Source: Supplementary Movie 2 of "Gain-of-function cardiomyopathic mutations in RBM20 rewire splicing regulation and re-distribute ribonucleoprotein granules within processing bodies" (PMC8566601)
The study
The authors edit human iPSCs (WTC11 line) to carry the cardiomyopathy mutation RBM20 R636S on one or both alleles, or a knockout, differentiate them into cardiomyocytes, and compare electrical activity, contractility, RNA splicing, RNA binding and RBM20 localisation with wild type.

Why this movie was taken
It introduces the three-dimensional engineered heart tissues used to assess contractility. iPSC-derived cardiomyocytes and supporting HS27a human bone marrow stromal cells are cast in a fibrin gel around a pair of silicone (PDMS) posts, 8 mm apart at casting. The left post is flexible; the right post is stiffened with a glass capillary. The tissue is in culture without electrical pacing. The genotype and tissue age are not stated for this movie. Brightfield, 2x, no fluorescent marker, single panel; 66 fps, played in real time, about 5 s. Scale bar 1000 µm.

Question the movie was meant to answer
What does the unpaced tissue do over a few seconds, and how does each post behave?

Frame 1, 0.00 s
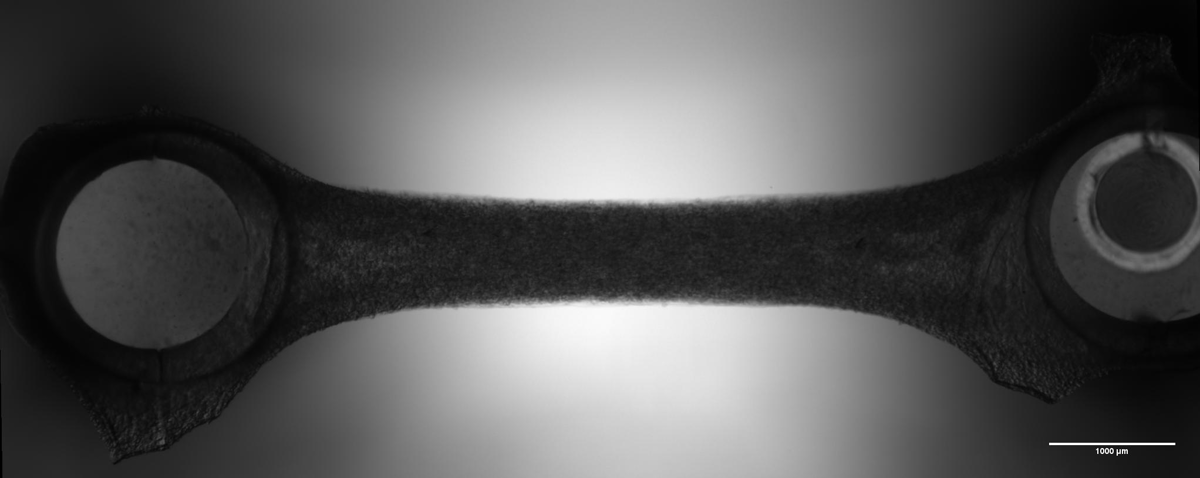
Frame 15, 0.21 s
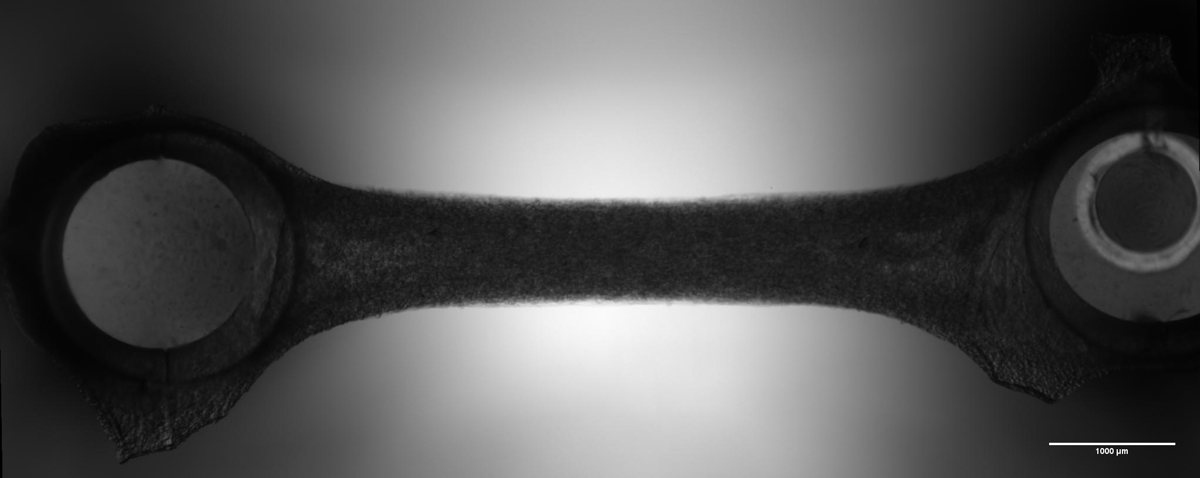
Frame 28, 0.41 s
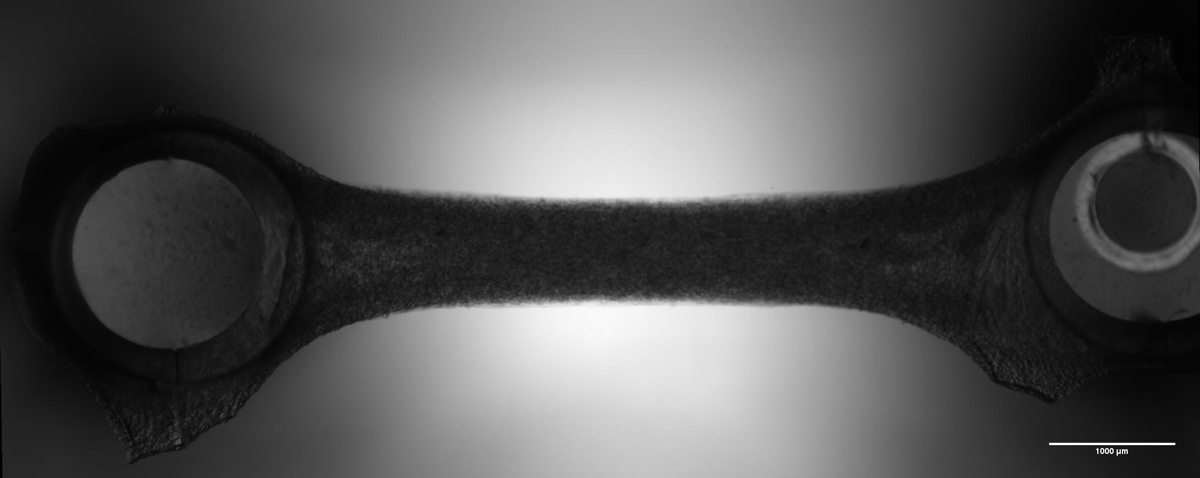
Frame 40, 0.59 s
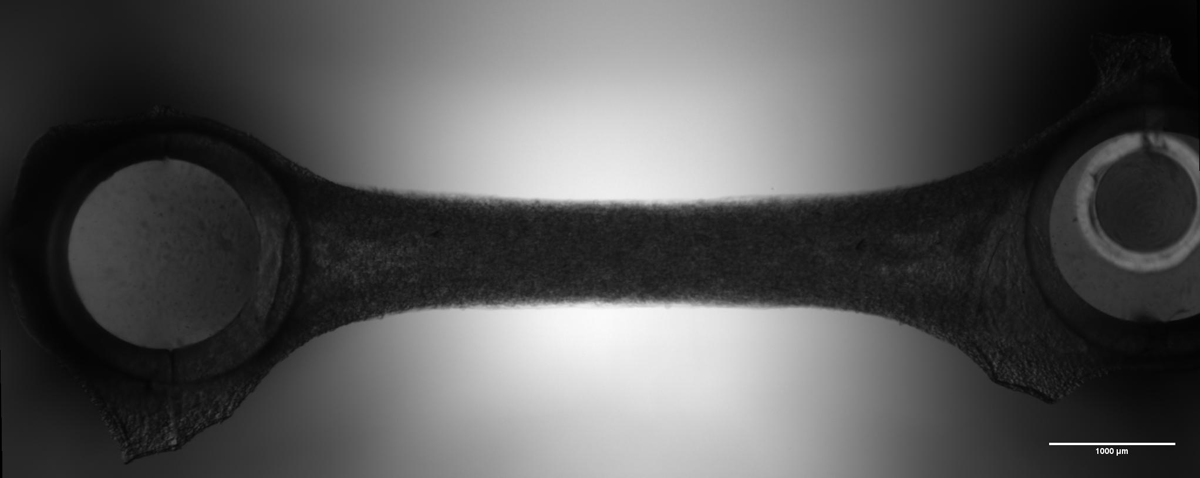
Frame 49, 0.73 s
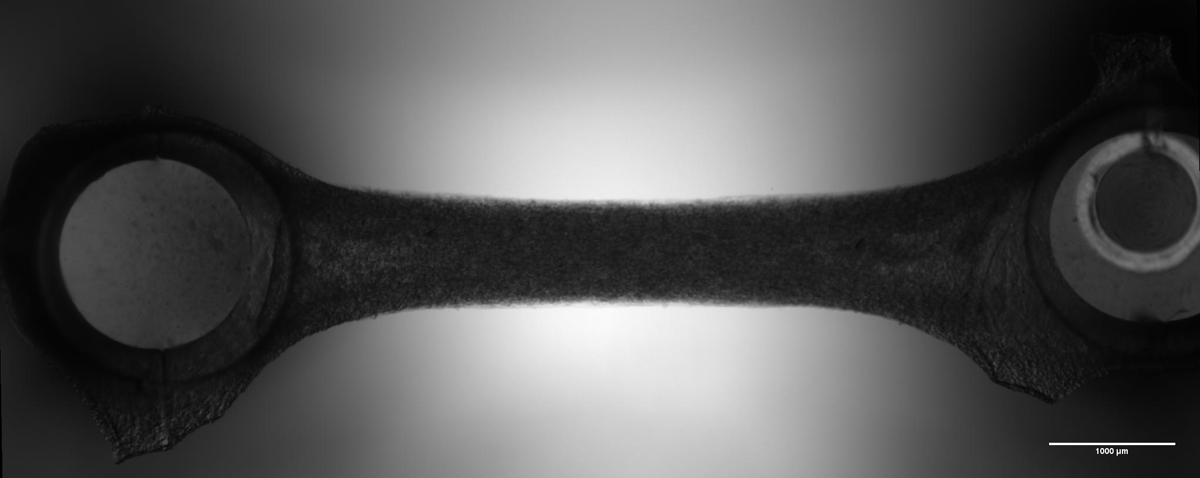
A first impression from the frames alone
Shortening starts beside the stiffened post in every beat and reaches the flexible end late, with an apparent speed of only about 3 to 6 cm/s. Seen: in all five beats the muscle beside the anchored post shortens first (about 1.8% against 0.4% or less at the flexible end when the post has moved about 50 µm) and also lets go first. Half-maximal shortening is about 0.07 or 0.14 s later over 4 mm, depending on which frame spacing is real. Established: conduction in well-coupled cardiac tissue is normally faster than this. Inference: in a strip loaded in series, a purely stiffer or weaker end activated at the same moment would not be expected to keep the same order in both rise and relaxation, so delayed activation looks more likely than a passive lag. A fixed pacemaker site at the stiff-post end, where the load is close to fixed-length, is also worth asking about. Voltage and calcium are unseen, and regional differences in contraction kinetics could still contribute.

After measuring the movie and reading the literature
Heart-tissue contraction starts at one end
In the one unpaced strip of lab-grown human heart muscle filmed, each beat starts beside the rigid post and spreads most of the way towards the flexible one over roughly a tenth of a second, probably because the beat is triggered at one end, although no electrical signal was recorded.

What cannot be tested comes first. One unpaced tissue was filmed, by brightfield only, so its electrical activation, its response to pacing from the other end and its repeatability are unknown.

What is seen is solid. A strip of human heart muscle beats between a rigid and a flexible post. Local texture tracking shows muscle beside the rigid post shortened 1.5-2.1% when the flexible end has shortened 0.4%. The order holds in 4 of 4 beats with a recorded start; the fifth was already under way. The delay grows almost linearly for 3.3 mm, then flattens over the last 1.2 mm, so the flexible end is late but not the latest.

Over those 3.3 mm the delay is similar at 10% rise, half rise and half relaxation (8.5, 9.8 and 10 slow-part frames), with little change in twitch width. The late end is stretched first in 4 of 4 beats. A toy series chain with staggered activation behaves like this; synchronous chains with graded kinetics, strength or stiffness do not. I put delayed activation at about 0.75.

Four results lower it. The last 1.2 mm breaks the gradient. Over the whole strip, relaxation lags less than rise, where the model predicts more. Movie 3, a different, field-paced tissue, has no one-way gradient but does have a late, pre-stretched weak zone. And the model makes such a weak zone lead, not lag, so it is incomplete and regional kinetics remain a live rival. A second measurement, of strip width, failed.

Speed is weaker still. The frame interval doubles near frame 154, against a caption giving one rate. The beat rate is therefore 0.66 to 1.32 Hz and the whole-strip speed 3.4 to 6.8 cm/s, a speed of contraction, not of conduction.

The source paper, in the parts read, reports only post motion for these tissues. Fig. 1e shows what looks like this tissue, labelled wild type; Fig. 1d gives about 11 cm/s for wild-type 2D cultures. Published heart tissues conduct at about 5-18 cm/s (PMC9583221), and end-paced ones carry a one-way calcium wave (PMC8828044). What is left as new is small: one spontaneous, label-free example of known behaviour. Whether the stiff post draws the pacemaker is untested, since one tissue has an even chance of starting at that end. The practical point is that this file should not be used for absolute timing.

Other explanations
1) Synchronous or nearly synchronous activation with regional differences in contraction kinetics, about 0.17. For: Movie 3 shows a regional lag under field pacing that strength alone does not explain in the model; relaxation lag is smaller than predicted by delay. Against: graded kinetics (rise .10 to .20 s) gives lags of 19/53/258 ms at t10/t50/relaxation and doubles width, against 8.5/9.8/10 frames and near-constant width here.
2) Synchronous activation with graded strength or stiffness, about 0.04. Against: the weaker or stiffer far end leads, amplitude falls to 0.27-0.66; here it lags and mid-strip amplitude is uniform.
3) Tracking, focus or frame artefact as the source of the ORDER, about 0.01: same order either side of the frame-interval change, rest noise mostly about 0.02% strain. An independent check by strip width FAILED technically, so the order rests on texture tracking alone. The SPEED is compromised by the frame-interval change.
4) Unreported pacing, about 0.05, overlapping the best explanation: intervals vary by about 0.15-0.3% and would be 1.00 Hz at 100 fps; the caption says spontaneous.
5) The stiff post attracts the pacemaker: untested; with 1 tissue an origin at that end has a 50% chance by luck.

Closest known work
PMC8828044 (opened, passages), nearest: human fibrin engineered heart tissue excited from one end carries a calcium wave in about 50 ms over 8 mm (about 16 cm/s), while effective field stimulation is near-instantaneous; the authors expect some dyssynchrony in spontaneous beating. Same: one-way activation of a strip. Differs: imposed pacing, calcium, faster. Left as new: only the label-free local strain order in one spontaneously beating strip with unequal posts.
PMC9583221 (opened, passages): conduction in hiPSC heart tissues about 5-6 cm/s at day 7, up to 18 cm/s (ventricular) at day 28; the pacemaker-cell end of composite tissues leads. Same: speed range, leading end. Differs: optical mapping, built-in pacemaker end.
PMC13492994 (opened, passages): strain asynchrony metrics in brightfield microbundles. Same readout; no propagation speed in the passages read.
PMC6895104 (opened, passages): brightfield image correlation showing origins and spread of spontaneous contraction in cardiomyocyte culture; not a two-post strip.
PMC10932571 (opened, passages): activation maps of spontaneously beating WTC micro-heart muscles; no speed value read.

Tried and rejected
Strip-width timing as an independent check: failed, correlations 0.18-0.53 and lags at the search limit, the right-hand edge being too dim. Force-added strain correction: search hit its ceiling, so rows with c above 0 are meaningless. Clock calibration by upstroke velocity/amplitude: 0.0521 per slow frame, i.e. 3.4, 5.2 or 6.9 per s, against 11.3 per s in Movie 3; leans to the faster clock but rate, medium and tissue differ. Copied-frame search: none found. Pre-stretch as proof of late activation: rejected, Movie 3 has it too. Could not be run: voltage or calcium mapping, reversed pacing, sibling unpaced tissues.

